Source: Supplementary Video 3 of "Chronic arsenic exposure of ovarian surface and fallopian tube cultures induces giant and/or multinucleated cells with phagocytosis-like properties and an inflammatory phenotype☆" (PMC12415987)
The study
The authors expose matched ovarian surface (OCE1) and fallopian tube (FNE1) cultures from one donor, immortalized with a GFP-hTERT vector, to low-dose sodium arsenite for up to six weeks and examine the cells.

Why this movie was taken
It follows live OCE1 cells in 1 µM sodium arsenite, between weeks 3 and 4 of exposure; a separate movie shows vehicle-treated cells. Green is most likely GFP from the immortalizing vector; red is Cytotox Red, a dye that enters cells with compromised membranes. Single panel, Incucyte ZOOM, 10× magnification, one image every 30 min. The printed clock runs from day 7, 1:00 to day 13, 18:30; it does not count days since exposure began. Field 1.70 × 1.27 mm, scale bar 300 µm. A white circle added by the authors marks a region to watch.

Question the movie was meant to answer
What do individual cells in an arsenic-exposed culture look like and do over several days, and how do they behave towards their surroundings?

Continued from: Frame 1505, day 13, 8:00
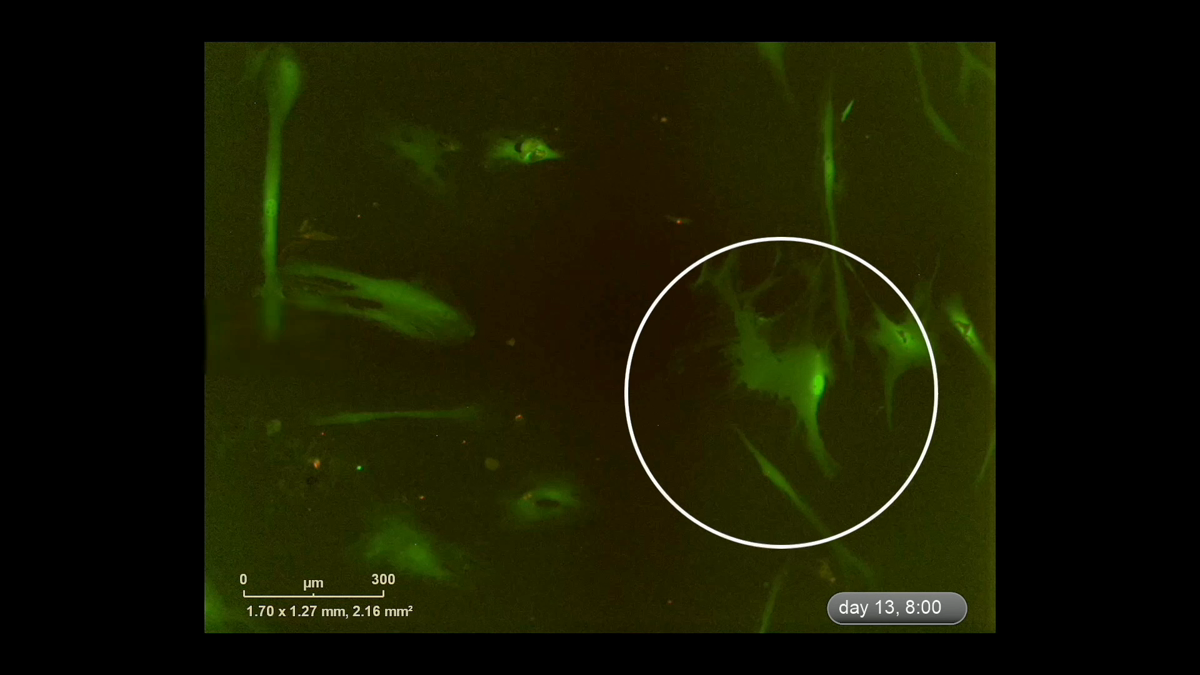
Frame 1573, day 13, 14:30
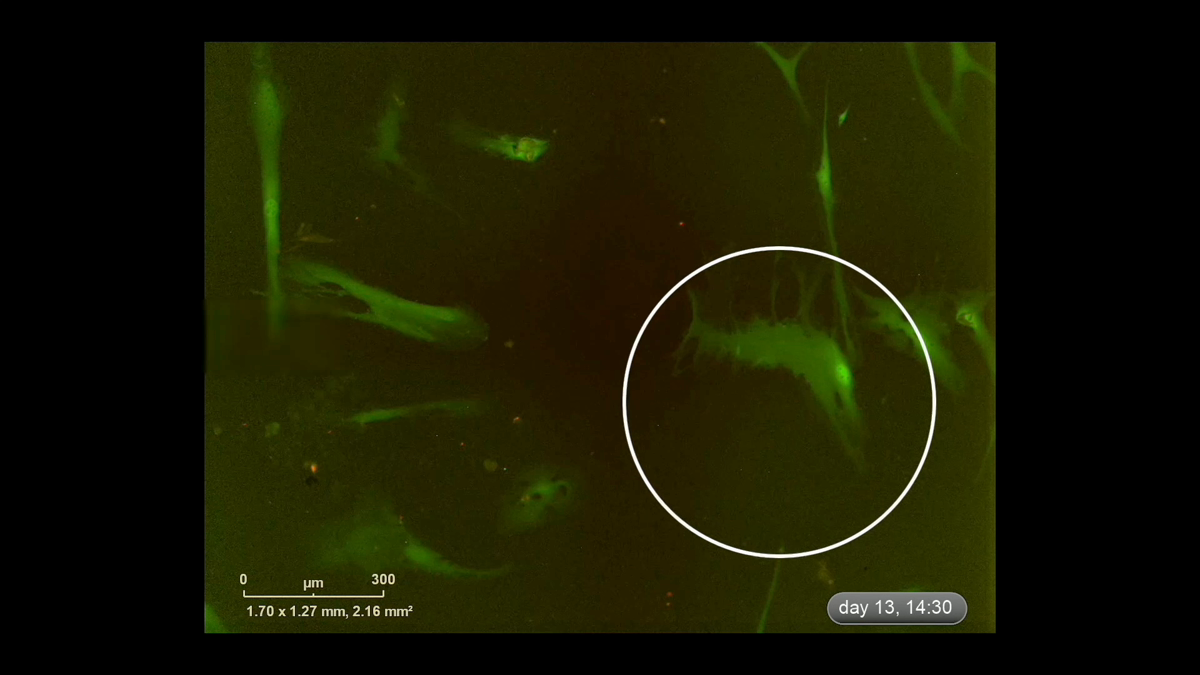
The stellate cell is reorganizing into a curved band with its nucleus at one end, so its turn toward the right-hand neighbour continues. Its nucleus rounds by 9:00, so the earlier narrowing was reversible, then moves about 60 µm toward the neighbour. The upper margin gathers into slender, still-anchored retraction fibres, and the body elongates, as tension between opposing adhesions would produce. A second prong appears beside the lower arm by 11:30; lamella then fills between them, leaving a dark slit that is more likely a gap than a vacuole.

The spindle cell below drags a thin tail until 10:00, withdraws it roughly 200 µm by 11:30, then leaves the field. The neighbour loses its lower tail and elongates toward the right-margin cell, without an evident junction.

At lower left, the debris-bearing cell's ring disappears, reopens as an arc and ends as two holes, which favours shifting arms over a stable phagosome. The carrier keeps its corpses and extends a new process. No division or new Cytotox Red uptake is evident.

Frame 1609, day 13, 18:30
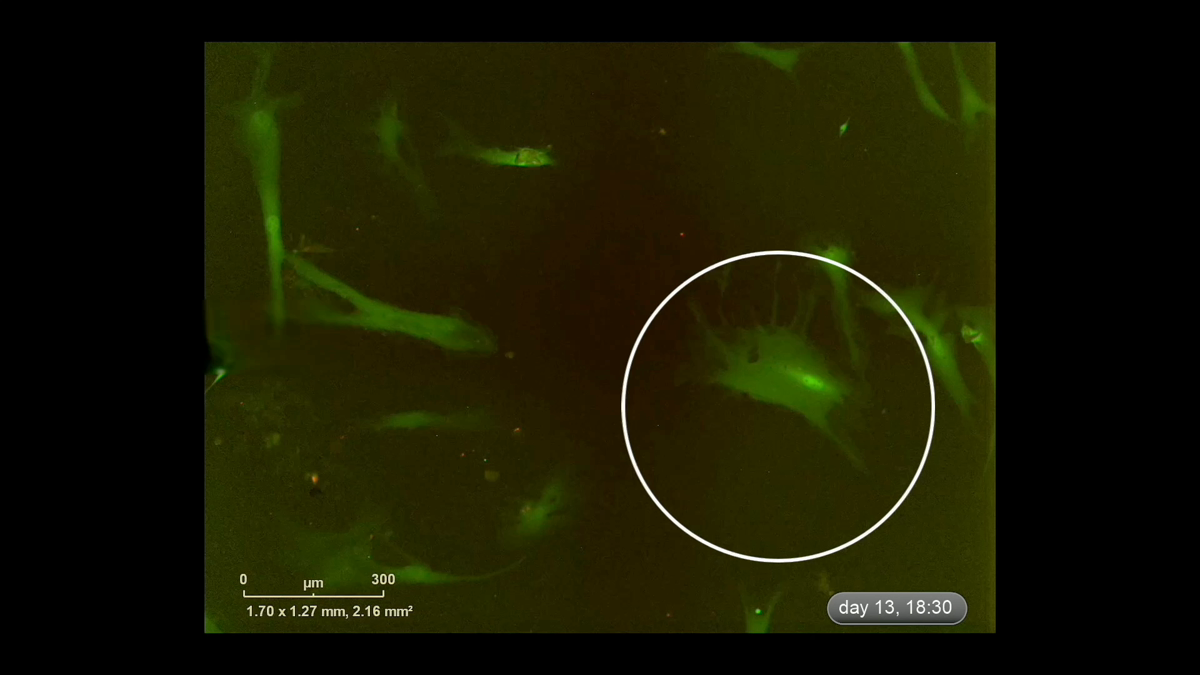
The stellate cell abandons its turn toward the right-hand neighbour, so its polarity is still reversible as the movie ends. Relative to stationary debris, its nucleus slides back about 65 µm into the body and narrows again, while the curved band broadens into a sheet. Its far-left end draws in, but the upper retraction fibres stay anchored. The lower-arm slit closes by about 16:30, which supports a gap between prongs.

The cell above moves fastest. It withdraws its long upper process, condenses into a teardrop by 16:30, then puts out a spiky fan. Its body travels about 150 µm along the still-anchored lower process, as rear contraction toward a front adhesion would produce. The tiny spindle it left behind stays put, fitting a shed fragment.

The neighbour narrows, and the debris-bearing cell's holes close as it elongates. The carrier keeps its two GFP-rimmed corpses. No division or new Cytotox Red uptake is evident. In the paper's vehicle-treated movie, a freshly plated field grows from about 60 to over 300 separable cells or clumps on the same clock, while this field stays near 30 objects. Sparse proliferation therefore goes with arsenite; crawling as separate spindles does not, because vehicle cells do it too.

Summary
Ovarian surface cells normally maintain an epithelial layer by spreading, migrating, dividing and keeping junctions. These weeks-exposed cells stay sparse and separate. They crawl by protruding lamellae, contracting and slowly releasing old adhesions, which leaves tails and retraction fibres. One process of nearly 500 µm breaks on day 7. A crescent-shaped cell collapses that day (16:00–16:30) and probably dies, taking up Cytotox Red. A migrating cell then carries this corpse about 500 µm by day 9, 0:30. The large stellate cell draws in a dead strand, probably engulfing it by day 8, 4:30. Neighbours gather around it on day 9, then part on day 10 (3:30–11:00), showing no stable junctions. One rounded cell probably divides on day 7 (from 2:00) and another clearly on days 9–10 (18:30–0:30), while other rounded cells merely repolarize. After a field jump late on day 11, several cells contract and re-spread. On day 12 (21:00–23:30) a carrier takes in a second corpse. Through day 13, 18:30, the stellate cell repeatedly reverses polarity without dividing or dying.

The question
The movie answers largely. Many cells are large, thin and variable in shape, beside smaller, brighter, mobile ones. They remain viable and motile for days, rarely divide, and explore neighbours without forming a lasting sheet. Towards dead material they are active: they pull, carry, contest and probably engulf it, best seen in the stellate cell on days 7–8 and the carrier on day 12. Some cargo is only held outside: a daughter cell drops its remnant on day 11 (2:00–3:00). In the paper's vehicle-treated movie, cells are smaller and multiply from about 60 to over 300 separable objects, while this field stays near 30. Low proliferation and large size therefore go with arsenite, although the vehicle field was freshly plated. Separate crawling occurs in both. Large size and rare division fit senescence, which arsenite induces in a liver line (PMC11701098), but do not prove it. One field cannot give rates.

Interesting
First, the carrier holds its first cargo from late day 8 to day 13, 18:30, over 4.5 days, and gains a second corpse from another cell. In chemotherapy-induced senescent tumour cells, degradation took about 7 h (PMC9632905). The long retention could mean slow lysosomal digestion or indigestible residue. I am fairly sure of retention and engulfment, unsure of digestion. pH-sensitive labelled corpses, LAMP1 and confocal imaging, with and without arsenite, would test it.

Second, cells seem to shed living-looking fragments: the broken process on day 7, the small spindle on day 12, and perhaps the large fan at left, which persists without an obvious nucleus to the end. Tension exceeding adhesion release could cause this. I am moderately sure for the small pieces and unsure for the fan. Nuclear and membrane labels with myosin inhibition would test it.

Third, the stellate cell stays undivided for over six days yet repolarizes and handles debris. It might be a senescent cell scavenging neighbours; confidence is low, because normal tissue cells also engulf dead cells (PMC6695441), and a newly divided cell here carries debris too. Tracking followed by SA-β-gal, p21 and EdU staining in both treatments would test it.

